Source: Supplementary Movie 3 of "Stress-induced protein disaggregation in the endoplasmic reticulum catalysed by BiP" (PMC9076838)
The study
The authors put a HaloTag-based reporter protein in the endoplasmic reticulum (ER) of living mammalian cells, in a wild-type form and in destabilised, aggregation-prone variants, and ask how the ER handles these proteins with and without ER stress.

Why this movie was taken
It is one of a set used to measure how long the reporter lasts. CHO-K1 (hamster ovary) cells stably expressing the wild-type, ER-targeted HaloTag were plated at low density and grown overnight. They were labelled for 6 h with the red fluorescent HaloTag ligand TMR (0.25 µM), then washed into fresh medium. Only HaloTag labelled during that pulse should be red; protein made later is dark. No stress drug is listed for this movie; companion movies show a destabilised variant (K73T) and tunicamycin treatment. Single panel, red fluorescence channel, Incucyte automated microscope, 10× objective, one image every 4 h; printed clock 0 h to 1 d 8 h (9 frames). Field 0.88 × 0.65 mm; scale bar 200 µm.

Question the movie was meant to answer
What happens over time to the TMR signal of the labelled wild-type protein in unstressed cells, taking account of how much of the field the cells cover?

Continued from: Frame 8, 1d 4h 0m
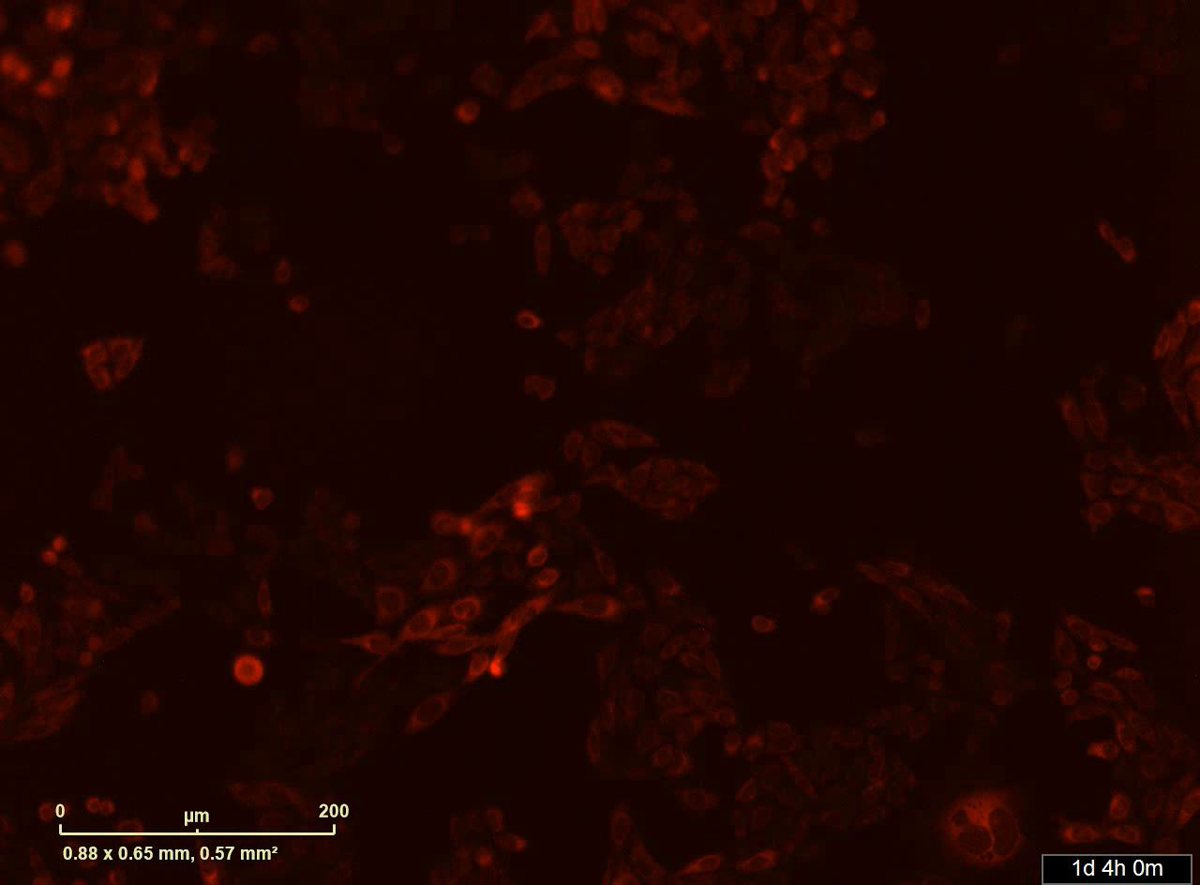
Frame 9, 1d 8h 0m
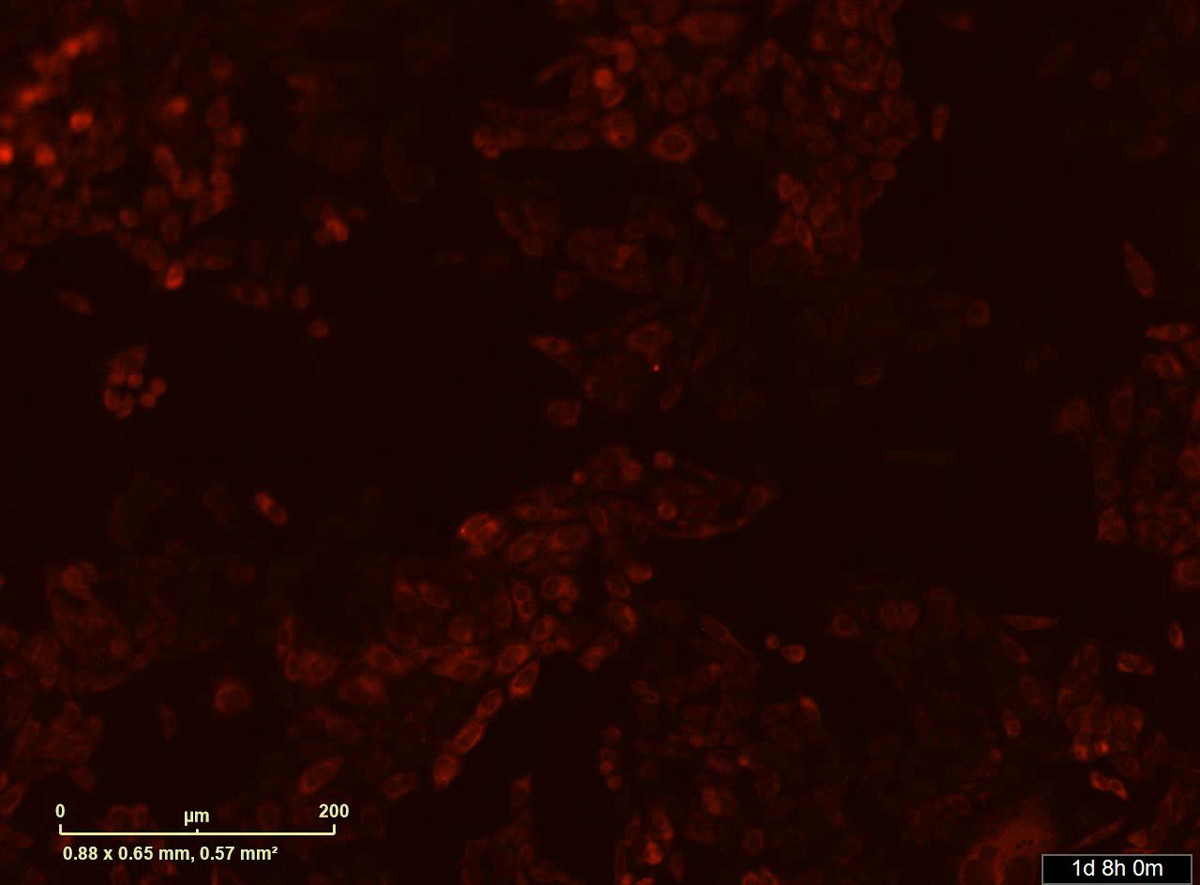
The cells end the movie still proliferating, with labelled HaloTag spread across a larger, denser population. The isolated cluster at left has gone from about four cells to seven or eight small rounded ones, probably by near-synchronous division. Its total light is nearly unchanged, so each cell now holds about half of what its parent had: here, for once, the label behaves as a fixed cohort shared between daughters. The central group is also more crowded, and TMR still rings dark nuclei there. Its brightest compact bodies are gone; they may have divided or respread, though detachment is possible.

The large round cell left of this group has given way to one spread cell with less than half its light. That suits one of two sisters, although rounding exaggerates a cell's light, so division remains unproven. The two-lobed cell at upper right is now apparently a single spindle, which weakens my earlier division reading. The giant cell has moved partly across the lower edge; it looks flatter and somewhat dimmer, but the light in view is about the same.

Over 32 h the covered area has grown about sixfold and total light four- to fivefold, so signal per area is only about a quarter lower. A fixed cohort would have thinned far more. Wild-type HaloTag therefore persists, but label was apparently added during much of the chase, and the late decline mixes dilution with turnover or bleaching.

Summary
Each CHO-K1 cell carries HaloTag in its ER, where wild-type protein should fold well and largely escape quality control. Covalently bound TMR was meant to mark one cohort that cells can destroy, export or share at division.

At 0 h the cells are sparse, with TMR around dark nuclei in the larger ones. By 8 h the central group has divided, and smooth, touching sisters both carry label. By 16 h most families have more members; rounded cells look bright because their ER is thicker, while spread cells look dim. At 24 h the cells have formed spindle-shaped groups and denser islands, and by 32 h these islands are expanding and merging. TMR still outlines perinuclear cytoplasm in many cells, without a widespread shift to puncta, although 10× cannot exclude some Golgi or lysosomal signal. The labelled area grows about sixfold, but total light also grows four- to fivefold. Labelled protein therefore appears to increase for about the first day, rather than merely being diluted.

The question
TMR signal persists for 32 h, with no abrupt or population-wide clearance. Per covered area it holds nearly steady from about 4 to 20 h, then declines; by 32 h it is about a quarter below the start. The authors fit summed TMR divided by confluence. For a sealed cohort that ratio would fall about sixfold here from growth alone, even with no degradation. The small fall observed is therefore not a pure measure of turnover: it combines loss, dilution and apparent new labelling. The movie supports persistence of the wild-type protein but gives no clean half-life.

The companion movies set limits. K73T without drug behaves similarly, with total light up nearly fourfold and a comparable modest fall per area, so this readout does not obviously separate the two proteins. With tunicamycin, cells barely expand their area and total light shows no sustained rise for either protein, so the rise accompanies growth. Area here means visibly labelled area; true confluence needs phase images.

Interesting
First, isolated families gain label. The left-hand family goes from one cell at 4 to 8 h to about four at 24 h and seven or eight at 32 h, while its total light rises about fivefold by 24 h and then levels off. Each of the four cells at 24 h holds about as much as the single cell at 8 h. Another family, right of the central group, gains about fivefold between 4 and 28 h. The likeliest cause is ligand retained in cells or medium labelling more HaloTag; such residual ligand is a known confound, and a dark blocker has been made for free binding sites [PMC7255903]. Rounding, focus and display processing also change a cell's summed light (one cell gained about 45% on rounding), but not fivefold. Confidence is high that the display signal rises, moderate on the cause. Test by adding a dark HaloTag blocker after the pulse, or a second-colour ligand, and by blocking protein synthesis.

Second, bright and faint families stay distinct for much of the movie, suggesting heritable differences in reporter expression. Confidence is moderate, since focus and thickness also vary. Test by sorting bright and dim cells, recloning and relabelling them.

Third, a giant cell near the lower right, entering by 24 h, contains several large dark compartments at 28 and 32 h, possibly nuclei after failed cytokinesis, or vacuoles; cell fusion is another possibility. Confidence in the cause is low. Test with DNA and membrane markers and faster imaging.

